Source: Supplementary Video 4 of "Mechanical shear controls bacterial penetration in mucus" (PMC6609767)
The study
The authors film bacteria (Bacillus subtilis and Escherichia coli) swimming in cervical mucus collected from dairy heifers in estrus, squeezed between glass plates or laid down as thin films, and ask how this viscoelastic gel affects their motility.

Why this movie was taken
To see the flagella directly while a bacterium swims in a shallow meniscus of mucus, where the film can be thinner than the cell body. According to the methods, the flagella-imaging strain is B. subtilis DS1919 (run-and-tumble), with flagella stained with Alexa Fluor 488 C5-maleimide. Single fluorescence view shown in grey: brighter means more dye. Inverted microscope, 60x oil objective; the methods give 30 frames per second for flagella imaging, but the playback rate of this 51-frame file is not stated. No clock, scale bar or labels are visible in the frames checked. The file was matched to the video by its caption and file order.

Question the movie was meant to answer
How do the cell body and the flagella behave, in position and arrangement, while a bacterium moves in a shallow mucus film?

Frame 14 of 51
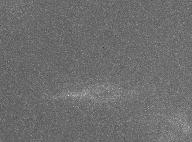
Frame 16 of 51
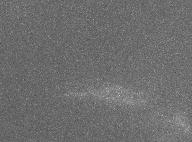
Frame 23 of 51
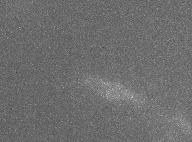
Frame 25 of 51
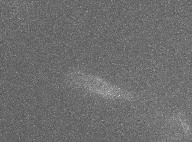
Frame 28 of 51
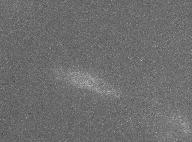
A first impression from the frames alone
A run-and-tumble bacterium backs out without turning its body, and the tapered end of its dye signal changes sides. Seen: the dye signal runs with a narrow streak behind a broader front (clear to frame 18), stops around frames 19-21, then moves back with its former rear leading. The long axis never swings round, and by frames 23-28 the narrow end faces the stationary object. Known: free-swimming peritrichous cells usually tumble and pick a new heading with the bundle again behind, while jammed E. coli can back out when the bundle moves to the other side of the body. Inference: confinement in the mucus film blocks body rotation, so the filaments swap ends instead and the tumble becomes a reversal. This is the most informative event in the movie, but it is one event and body and filaments are not separated.

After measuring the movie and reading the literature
Bacterium backs out of thin mucus unturned
One bacterium (1 of 1 filmed with dyed flagella) stalls in a thin mucus film and backs out without swinging end for end, its dyed tail fades from the old rear, and a full new tail on the new rear is not seen here, although the authors already report that tail swap for this movie.

What this movie cannot show comes first. Body and flagella share one dye, so no test here separates them. The one test available for a new bundle, extra dye far out on the new rear, came out against it: 399 before and 429 after.

A swimming bacterium normally pushes itself with a trailing bundle. To go back the way it came, the body must turn round or the bundle must change ends. The first reader saw a change of ends, and proposed that confinement turns a tumble into a reversal.

In the single cell filmed (1 of 1), the reversal is real. It slows from 6-9 px per frame to almost none at frame 20 and leaves with its former rear leading. The dye axis tilts by 25-30 degrees in all but never swings end for end in the image plane. The left end is narrower in 10 of 10 frames before the stall and the right end in 15 of 15 after, by about half as much. The sign change survives 18 analysis settings on average. The old streak fades over frames 19-22.

Three measurements are less tidy. No new streak is gained. The bright core also shortens, from about 51 to 38 px, and recovers only to about 44, so brief tilting out of plane is not excluded. The cell leaves along a diverging line and is not faster, unlike the paper's tunnel-following cells, though the paper allows such cases.

In Video 3, where only bodies are visible, 9 of 10 detected reversals, in 8 cells, ended with less than 30 degrees of net axis change, with wobbles of 8-45 degrees on the way. The tenth pivots beside a speck. The detector may miss wide U-turns, so this is repetition, not a rate.

The finding is not new. The abstract, the movie caption and Fig. S1, which matches frames 18-20 by eye, state that the stopped cell's bundle bends and reorganizes on the other side. Fig. 8B shows the swap with a clear new streak, apparently in another recording. The proposed tumble is untested. The authors see reversals consistently in smooth swimmers, and jammed E. coli without motor switching roll their filaments from tail to head (PMC7326100). Wild-type E. coli stuck to a surface also back off without reorienting (PMC7522084).

So: an ordinary, already published event, seen once, with the reversal firm and the complete bundle swap inferred.

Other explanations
1) First reader's trigger, a tumble made into a reversal by confinement: untested. For: DS1919 tumbles. Against it as a requirement: authors report reversal consistently in smooth swimmers; delta-cheY E. coli also do it. About 25% as trigger of this event (compatible with the tail swap).
2) Bundle stays on the old end, wrapped or pulling: for, no gain of signal on the new rear; against, the old streak disappears and the blunter end leads in 15 of 15 frames. About 12%.
3) Out-of-plane end-over-end flip: for, half-maximum length briefly drops to 38 px and recovers to about 44; against, only a modest drop, and the signal stays elongated in every frame. About 8%. My earlier statement that tail loss fully explains the shortening was too strong.
4) Focus or background makes the taper change: for, dim cell, effect halves; against, sign stable over 18 settings and 15 frames. About 5%; cannot explain the reversal.

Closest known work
PMC6609767 (source, opened): same movie, same event, same tail swap; differs from the first reader only in the trigger (buckling on stopping, not a tumble). PMC7326100 (opened): stained filaments of jammed delta-cheY E. coli roll from tail to head and rebundle with little body rotation; differs in species and agar swarm. PMC7522084 (opened): wild-type E. coli W3110 stuck to a surface escape by 180 deg reversals without body reorientation, with filaments turning curly and pushing from the opposite side as described by Turner et al. (not opened). Nothing is left as new.

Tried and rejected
First segmentation clipped the cell at x=150, redone. First Video 3 tracker counted sign changes of speed along a continuous axis, which cannot count U-turns and so favours no-turn events; its 7 of 10 is withdrawn, and its 149 deg 'turn', in a crowded spot, is not a valid positive control. Replaced by a heading-based detector. The earlier suggestion that glow hides a gain on the right is withdrawn: frames 9-13 are far from the glow and give the same value. The earlier description of Fig. 8B as a view of this event is withdrawn. Late left-tail values (frames 32-37) are negative from background residue and unused. Literature searches gave nothing closer.

